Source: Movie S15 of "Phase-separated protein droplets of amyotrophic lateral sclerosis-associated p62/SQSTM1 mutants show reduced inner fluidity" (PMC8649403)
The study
The authors express wild-type p62 or p62 carrying missense mutations linked to ALS, frontotemporal degeneration or Paget's disease of bone in cultured cells. They test partner binding, NRF2 activation, autophagic turnover, and the properties of the p62-positive structures that form in cells.

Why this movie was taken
It is one of a set of ten photobleaching (FRAP) movies, one each for wild-type and nine mutants; by its number this one is K344E (ALS/FTD-related). Human Huh-1 cells were transfected with GFP-tagged p62 for 24 h. The single greyscale channel is GFP-p62; brightness reports the amount of unbleached GFP-p62. One p62-positive structure fills much of the view. For this set, the legend says the central portion was bleached (488 nm laser); the position and exact moment of the bleach are not marked in the two frames seen. Printed clock: 0 to 20 min. Scale bar 1 µm.

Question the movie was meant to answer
After part of the structure is bleached, what happens to the GFP signal in the bleached and unbleached parts over time, and how quickly?

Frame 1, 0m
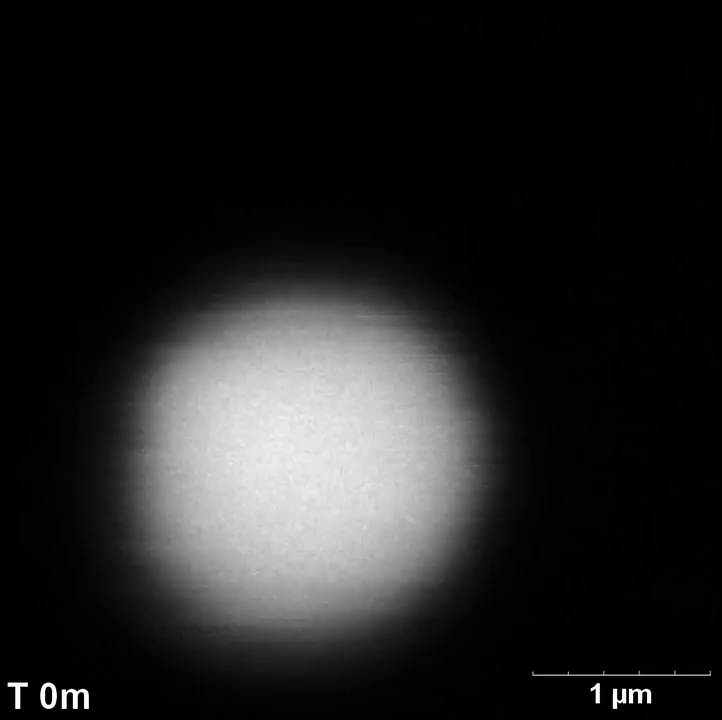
GFP-p62 has gathered into a single rounded body about 2 µm across in the cytoplasm of a Huh-1 cell, and the experiment asks whether its molecules can move. From other work, p62 is an autophagy receptor that forms filaments through its PB1 domain. Its UBA domain binds polyubiquitin chains, which crosslink those filaments into condensates. Its LIR motif recruits LC3 for autophagic turnover, and the neighbouring KIR motif captures KEAP1, releasing NRF2. K344E lies in the short stretch between the LIR and KIR cores, leaving PB1 and UBA intact, so assembly itself would be expected to survive.

Bleaching will destroy GFP fluorescence in the central part without removing the protein. Recovery there would require unbleached p62 to arrive from the body's periphery or from the cytosol. Loss from the rim as the centre refills would point to internal mixing, while a persistent dark zone would indicate a largely immobile network.

At 0 min the body looks unbleached: GFP-p62 fills it almost evenly, with no dark centre. The very dim surroundings suggest p62 is strongly concentrated here, leaving little visible soluble pool. The smooth, round outline fits a liquid-like condensate, but a gel that set after rounding up would look the same.

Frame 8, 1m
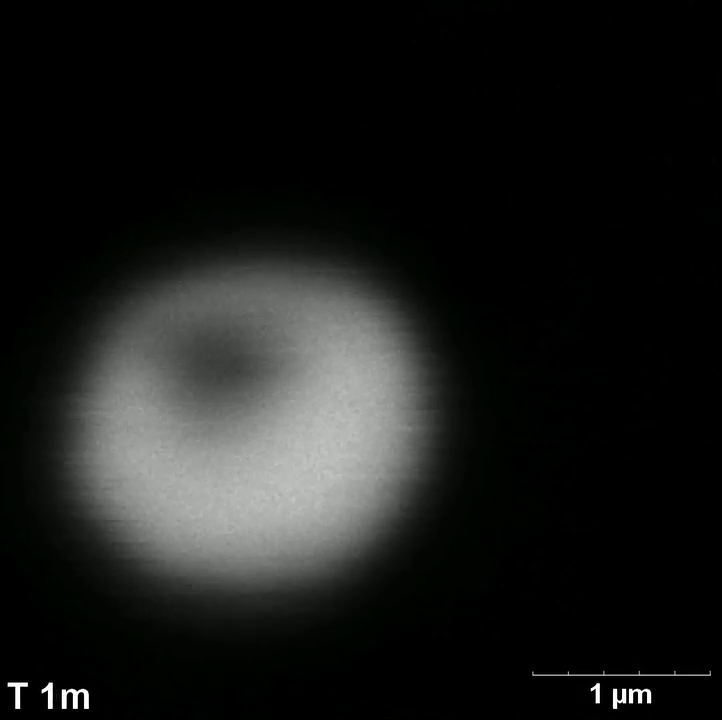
K344E p62 is mobile inside the body: unbleached molecules are beginning to mix into the zone that the laser darkened. The bleach hit an off-centre patch roughly 0.6-0.7 µm wide, not the exact centre anticipated earlier, and left its core at about 15% of the brightness of the opposite, unbleached side. Within the first minute the core rose to about a third, while the patch kept nearly the same width and its border became less steep, as expected if bleached and fluorescent p62 are trading places by diffusion. The thin strip between the patch and the nearest surface was only partly bleached. It brightens too but stays dimmer than the opposite side, so GFP-p62 is probably coming mainly from the large unbleached part, with little from the cytosol.

Partial filling over this distance in about a minute is very slow compared with free cytosolic protein, probably because PB1 and ubiquitin contacts must break and re-form before p62 can move. The unbleached part lost about 15% of its signal as the patch was bleached, too suddenly for mixing this slow, so stray bleaching is the likely cause. The body drifts but stays round; some tilt or focus shift could contribute to the fading.

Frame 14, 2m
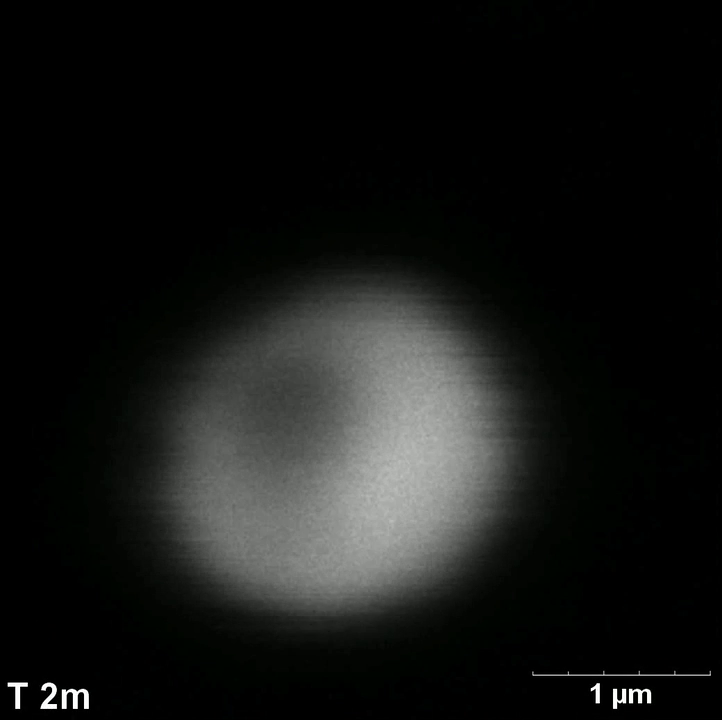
K344E p62 keeps exchanging inside the body, but the gradient is flattening slowly. The bleached zone has become a broad dip with no clear border, still deep, its core only about 40% as bright as the unbleached side against a third at 1 min. A dim shoulder now extends from it through much of the body, leaving the brightest GFP-p62 along one flank. Bleached molecules spreading outward while fluorescent ones move in would explain this, and a rigid network would have kept the original patch sharp.

The evidence is mainly the shrinking contrast. The core paled to nearly 45% of the bright side partway through the minute, then dimmed again together with the rest of the body. Pure internal mixing would conserve total signal, so this shared loss of nearly a fifth probably reflects a focus change. As the body drifted about half a micrometre, the dip and the bright side opposite it moved around the body's centre together by some 20-30°. The whole body probably turned or tilted, and the shoulder cannot be credited to diffusion alone. The surroundings remain nearly dark, giving no sign of a large cytosolic supply.

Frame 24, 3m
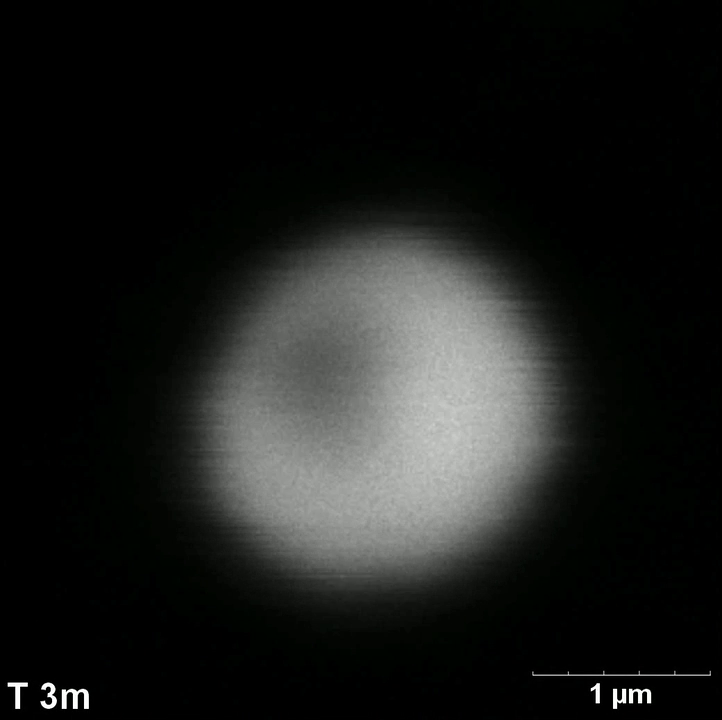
K344E p62 continues to refill the bleached zone, but slowly: over this interval the core goes from about 40% to nearly half as bright as the unbleached side, and the dip remains distinct. The thin strip between the dip and the nearest surface is slightly brighter than the dip's core. The bleach never darkened that strip fully, so its brightness does not show that p62 has travelled around the rim. Both strip and core gain on the opposite side, as expected if fluorescent p62 spreads in from the large unbleached part. Some entry from the cytosol is possible, but the dark surroundings still show no large supply.

Whole-body brightness rose again in bleached and unbleached parts alike, which mixing cannot do, so the earlier shared dimming was probably mostly focus or tilt, not permanent bleaching. The dim shoulder I partly credited to diffusion has also receded, and the dip's width varied as the body drifted, so that shoulder was probably largely a change in the optical section. Slow exchange through a crosslinked, viscous network still fits best.

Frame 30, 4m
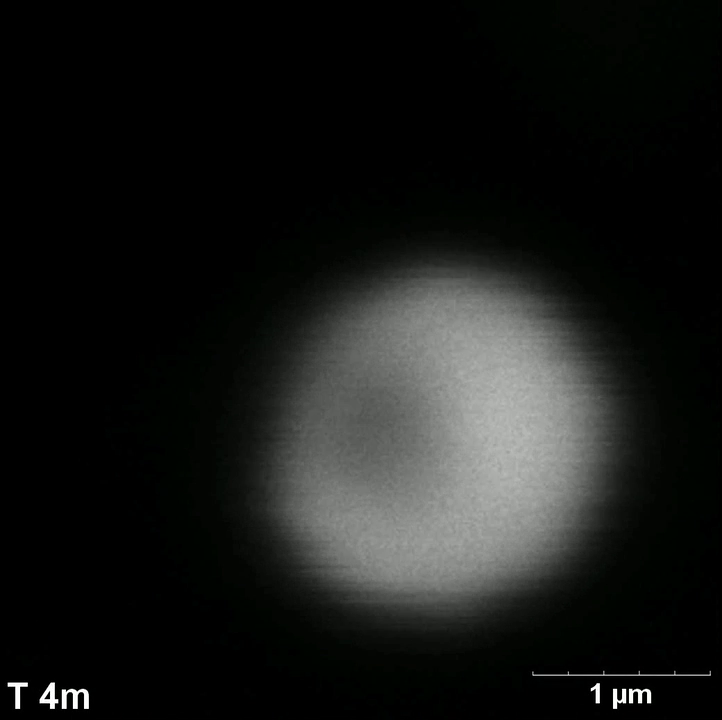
K344E p62 is still exchanging only slowly, with little clear refilling over this minute. The bleached zone remains a distinct, blurred dip, its core going from just under to just over half the brightness of the unbleached side. That small gain comes from the bright side dimming near the end of the interval while the core holds level, so it could be mixing, focus change or both. A 0.7 µm patch that persists for minutes suggests p62 stays held by many contacts, probably PB1 filaments crosslinked through ubiquitin, each of which must release before a molecule moves far. An immobile fraction is also possible.

The thin strip beside the dip keeps the same brightness relative to the opposite side and dims only when the whole body does, so it shows no separate flow around the rim. The body drifted roughly 0.4 µm, and the dip moved a further 15-20° around its centre in the same sense as before, which suggests that the whole body is turning slowly or tilting. The dark surroundings still show no sizeable soluble p62 supply.

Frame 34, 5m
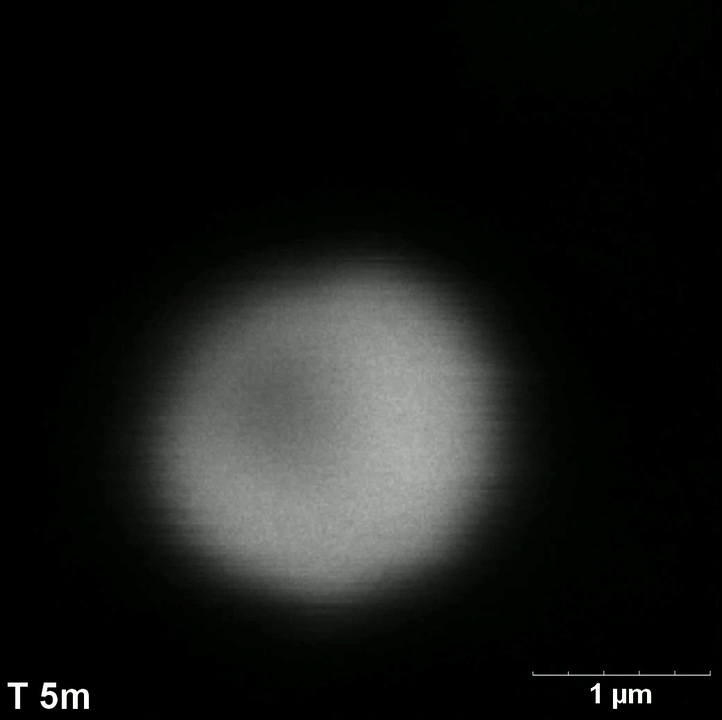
K344E p62 remains only slowly mobile: over this interval the bleached zone's core rises from a little over half to about 57% of the unbleached side's brightness and is still clearly a blurred dip. The gain is small but steady, and it comes about equally from the core brightening and the unbleached side dimming, as it would if bleached and fluorescent p62 were changing places. Filling has slowed since the first minute, as expected when diffusion works against a shrinking gradient, though a fraction of tightly crosslinked p62 would also leave a lasting dip.

The flank beside the dip brightens in step with the dip's core, so nothing points to a separate route for p62 around the rim. The body moved about 0.6 µm, mostly late in the interval, and carried the dip along, so this is movement of the whole body, whether by cytoplasmic motion or stage drift, without rapid internal stirring. The surroundings still show no sizeable soluble p62 pool.

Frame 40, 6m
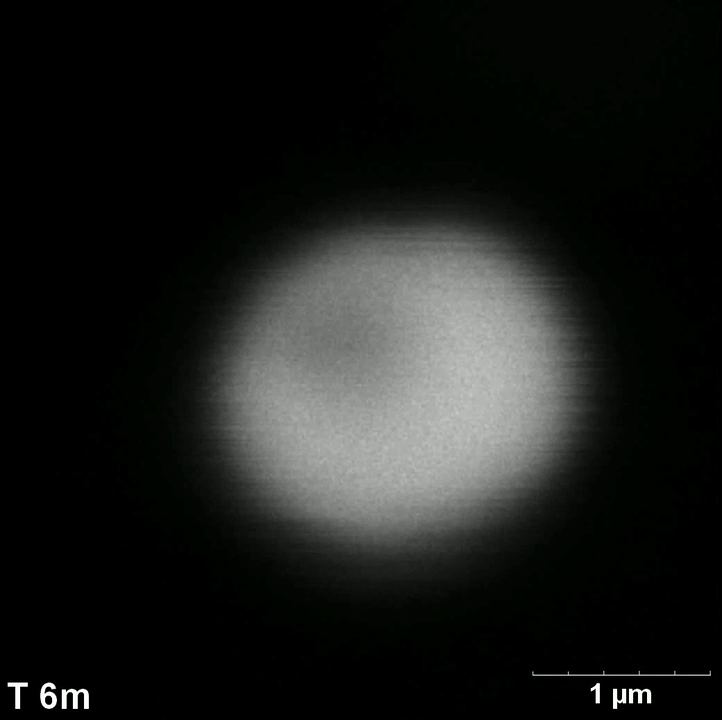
K344E p62 keeps trading places within the body, and the bleached zone is shallower at 6 min. Its core has risen from roughly 57% to about 65% of the unbleached side's brightness. The core brightened by about a fifth while the bright side brightened by less than a tenth, so this gain does not depend on the bright side fading, as it did at 4 min. The rise shared by both points to a better-focused section, since mixing cannot raise signal everywhere; the core's extra gain fits fluorescent p62 moving in.

The dip still grades smoothly into its surroundings, consistent with p62 moving by repeated release and rebinding of its contacts. Persistence after several minutes leaves room for very slow exchange or a bound fraction.

The body reversed direction and ended about 0.5 µm away, carrying the dip with it; a slight shift of the dip toward the nearest edge suggests rotation or tilt. Its slightly wider outline may reflect motion during scanning, so it is not evidence of p62 flow.

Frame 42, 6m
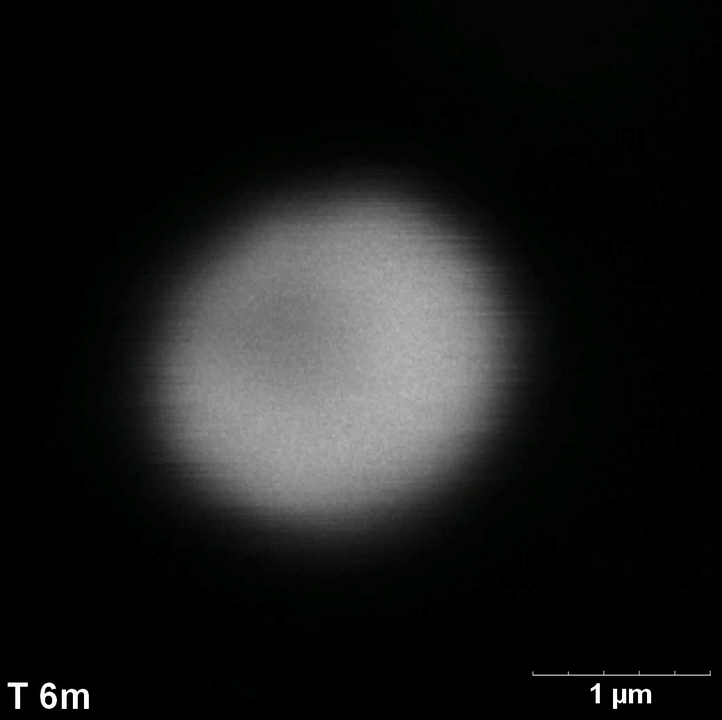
K344E p62 shows at most a little more exchange here, and the bleached zone is still recognisable. The clock still reads 6 min; this step covers only about 20 s. The core has risen from about 65% to just under 70% of the unbleached side's brightness. That gain comes from the unbleached side dimming slightly while the core holds steady. Bleached and fluorescent p62 trading places could do this, but so could a small focus change, and so short a step cannot separate them.

The body moved another 0.4 µm or so and carried the dip with it, so p62 is held in one cohesive mass that is not stirred as it moves. The dip now sits slightly closer to the body's centre, undoing its shift toward the edge noted earlier; that reversal favours rocking or tilt over directed p62 flow. The surroundings remain dark, so supply from a soluble pool still looks minor.

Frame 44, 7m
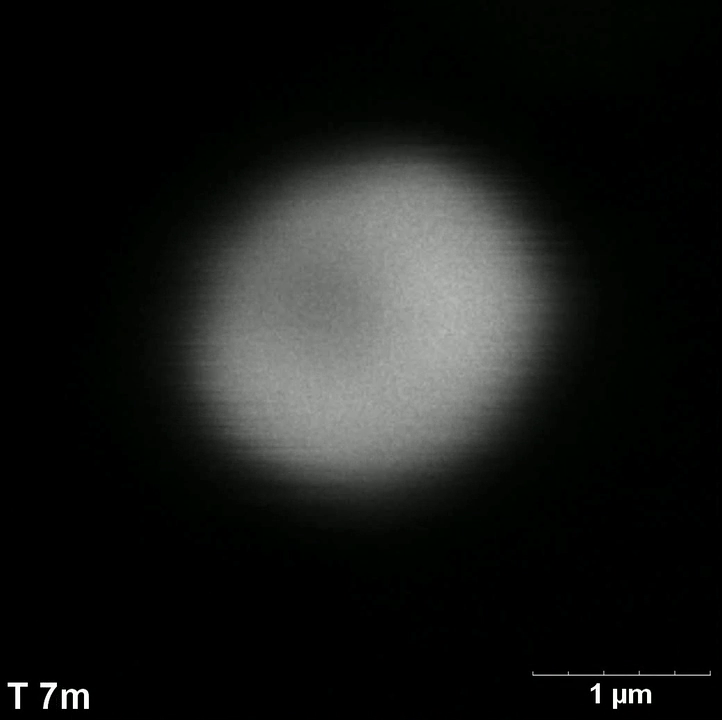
K344E p62 shows no further refilling over this 20-second step: the bleached zone's core is still just under 70% as bright as the unbleached side. The slight gain of the last step has held but not grown, and so short a step would be expected to add little at this pace. The dip is far shallower than at 3 min, when its core was just under half as bright, so the slow recovery over several minutes stands.

Half-recovery of a 0.7 µm patch in about five minutes would imply diffusion of very roughly 10⁻⁴ µm²/s, on the order of a hundred thousand times slower than typical for a free cytosolic protein. Repeated capture by PB1 and ubiquitin contacts could produce such slowing. A bound fraction would also leave a lasting dip, and one flat step cannot separate the two.

The body travelled about 0.3 µm while the dip kept nearly the same place within it, so the p62 network moves as one cohesive mass.

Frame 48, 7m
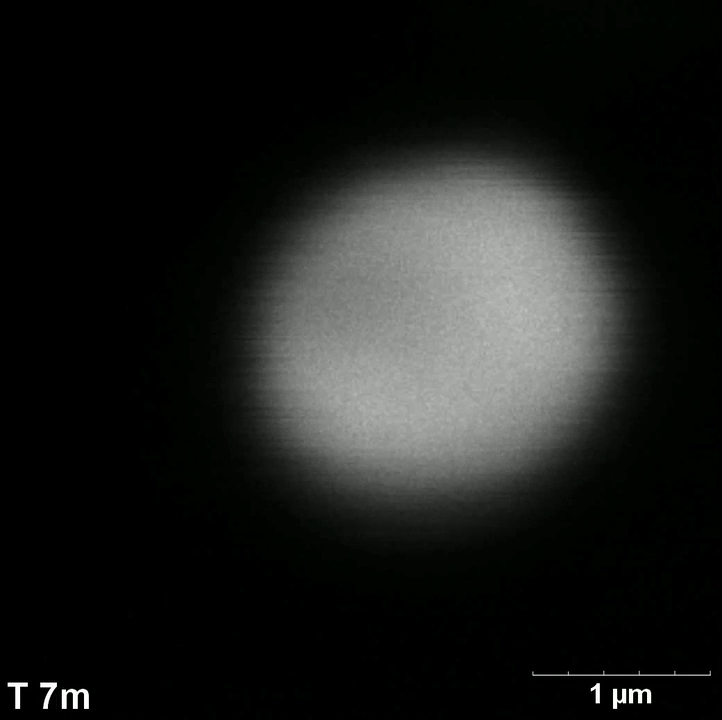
K344E p62 appears to be refilling the bleached zone a little further, with its contrast softening across this 40-second interval. The core goes from about 70% to about three-quarters of the unbleached side's brightness. The core brightens while the unbleached side ends close to its starting level, so this is better support for fluorescent p62 entering the zone than earlier gains that came from the bright side fading. The dip is now broad and faint, without a distinct border, as expected when molecules repeatedly release and rebind within a crosslinked network.

Less than a minute has passed, however, and the dip has shifted toward the nearest edge as the body ended about 0.4 µm away. The whole body is also brighter than at the start of the interval, so a change in the section imaged could account for part of the softening. If the gain lasts, the flat step before it was only a brief pause, not a plateau set by immobile p62.

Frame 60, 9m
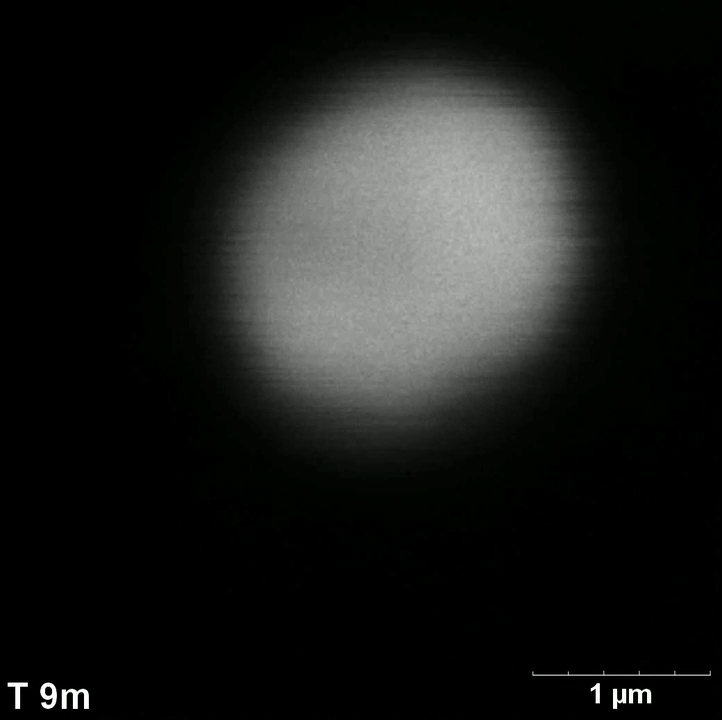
K344E p62 keeps the gain of the last step, but the bleached zone fills no further over the next two minutes: its core stays at about three-quarters to 80% of the unbleached side's brightness, and neither part changes by more than a few percent. The dip looked slightly stronger early in the interval, then settled as a faint, borderless trough. Slow exchange across an already shallow gradient is hard to detect over two minutes, so p62 may still be swapping. The pause would equally suit a fraction held by longer-lived contacts, and the two cannot be separated here.

The trough now lies closer to the surface than the original patch did, where the edge of the body naturally looks dimmer, so part of the remaining contrast may be geometry or tilt and the true filling may be somewhat further on.

The body wandered and then jumped, ending about 0.5 µm away with the dip on the same side, so its motion is still not stirring the p62 inside.

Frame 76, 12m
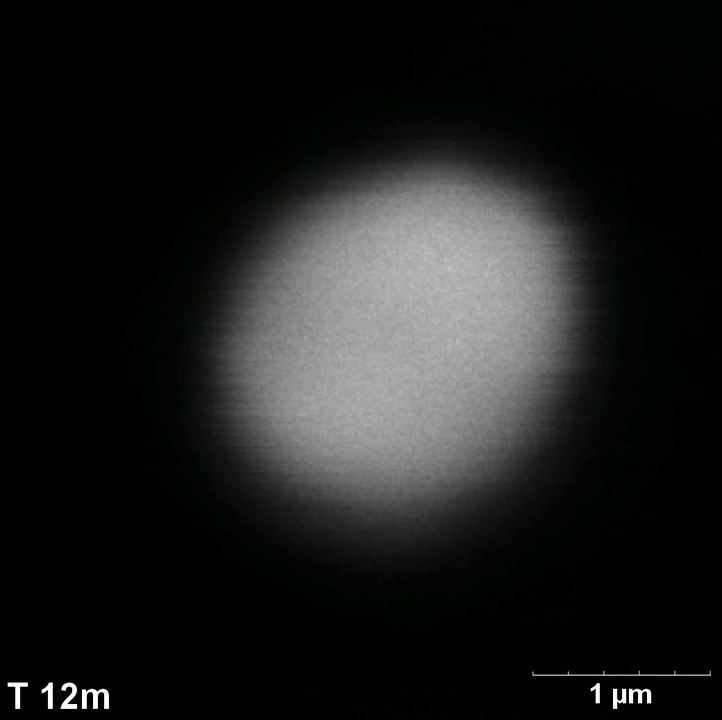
K344E p62 has nearly evened out across the body: after about three more minutes the bleached zone is only a trace, its core rising from roughly three-quarters to about 90% of the opposite side's brightness. Most of that change came in the first step, when the body's brighter side dimmed while the core held level, so a new optical section probably contributed. For most of the interval the zone was then a shallow band between two brighter ends of the body, as expected if bleached molecules had spread widely while fluorescent ones moved in. The band changed little until it faded near the end, as the whole body brightened. That shared rise also points to a focus or tilt change, so the final evenness probably overstates the exchange.

Even so, such extensive filling argues against a large immobile fraction; most p62 probably does release and rebind its PB1 and ubiquitin contacts, just slowly. The body looked slightly oval, then a little rounder, as it moved about 0.5 µm overall. Tilt or motion during scanning could cause this, so it is not firm evidence of liquid relaxation. The dark surroundings still favour internal redistribution over cytosolic supply.

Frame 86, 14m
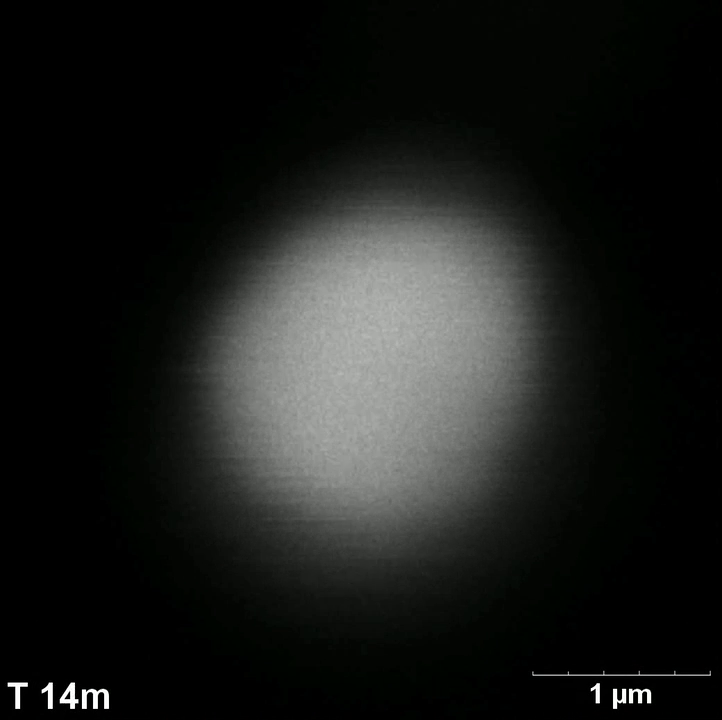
K344E p62 now looks essentially evenly mixed through the body: the last trace of the bleached zone comes back faintly as a shallow band soon after 12 min, then fades until no dip can be picked out on that side by 14 min. Brightness now falls off gradually from the middle toward the edges, as in a filled, rounded body. I warned at 12 min that the evenness was probably overstated. The band's brief return supports that, but its later fading suggests the mixing itself is real.

The body's edge is more blurred with a wider halo, and a mild dimness of about 15% has appeared on a flank away from the bleached side. Both point to a focus or tilt change, which may be hiding a small remaining difference. Evenness also shows only that bleached and fluorescent molecules have intermixed, since the destroyed GFP signal is not restored. Most p62 therefore seems able to exchange, over roughly ten minutes or more, leaving little room for a large fixed fraction. The body drifted only about 0.2 µm, and its outline could be affected by tilt or blur.

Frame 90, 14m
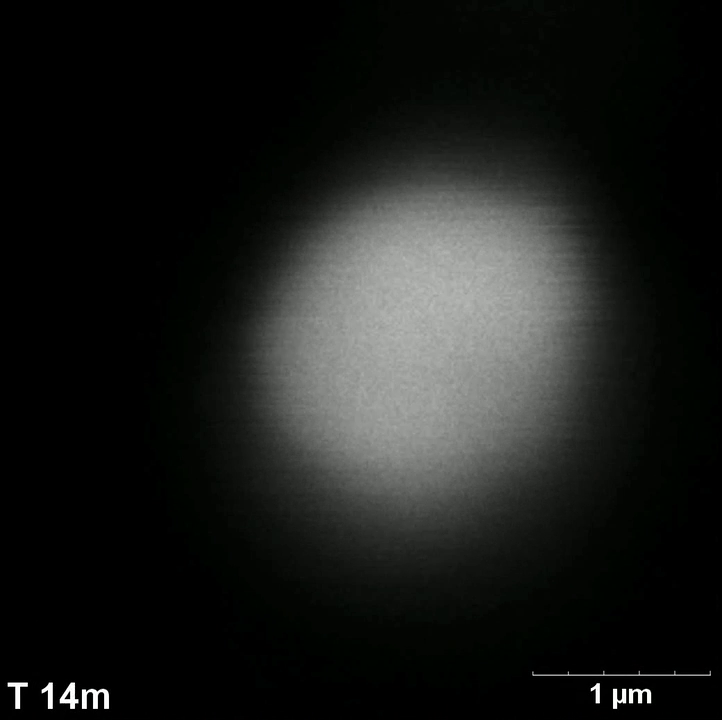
K344E p62 stays almost evenly mixed, with no clear further exchange in this step of less than a minute. GFP-p62 keeps about the same overall brightness, and no separate dark patch returns as the body moves about 0.3 µm, so the evenness at 14 min was not just one favourable view. The flank away from the bleached side remains roughly 15-20% dimmer than the flank opposite it, a faint slope that is real but lies in the wrong place to be a simple remnant of the bleached patch. The body's edge is still blurred with a wide halo there, so a thinner or tilted part of the body in the section is the likelier cause.

With almost no gradient left from the bleach, continued swapping of bleached and fluorescent p62 would no longer change the picture, so this quiet does not mean the molecules have stopped moving. The body keeps its slightly oval, cohesive form as it travels, consistent with a network whose contacts hold it together while individual molecules slowly exchange.

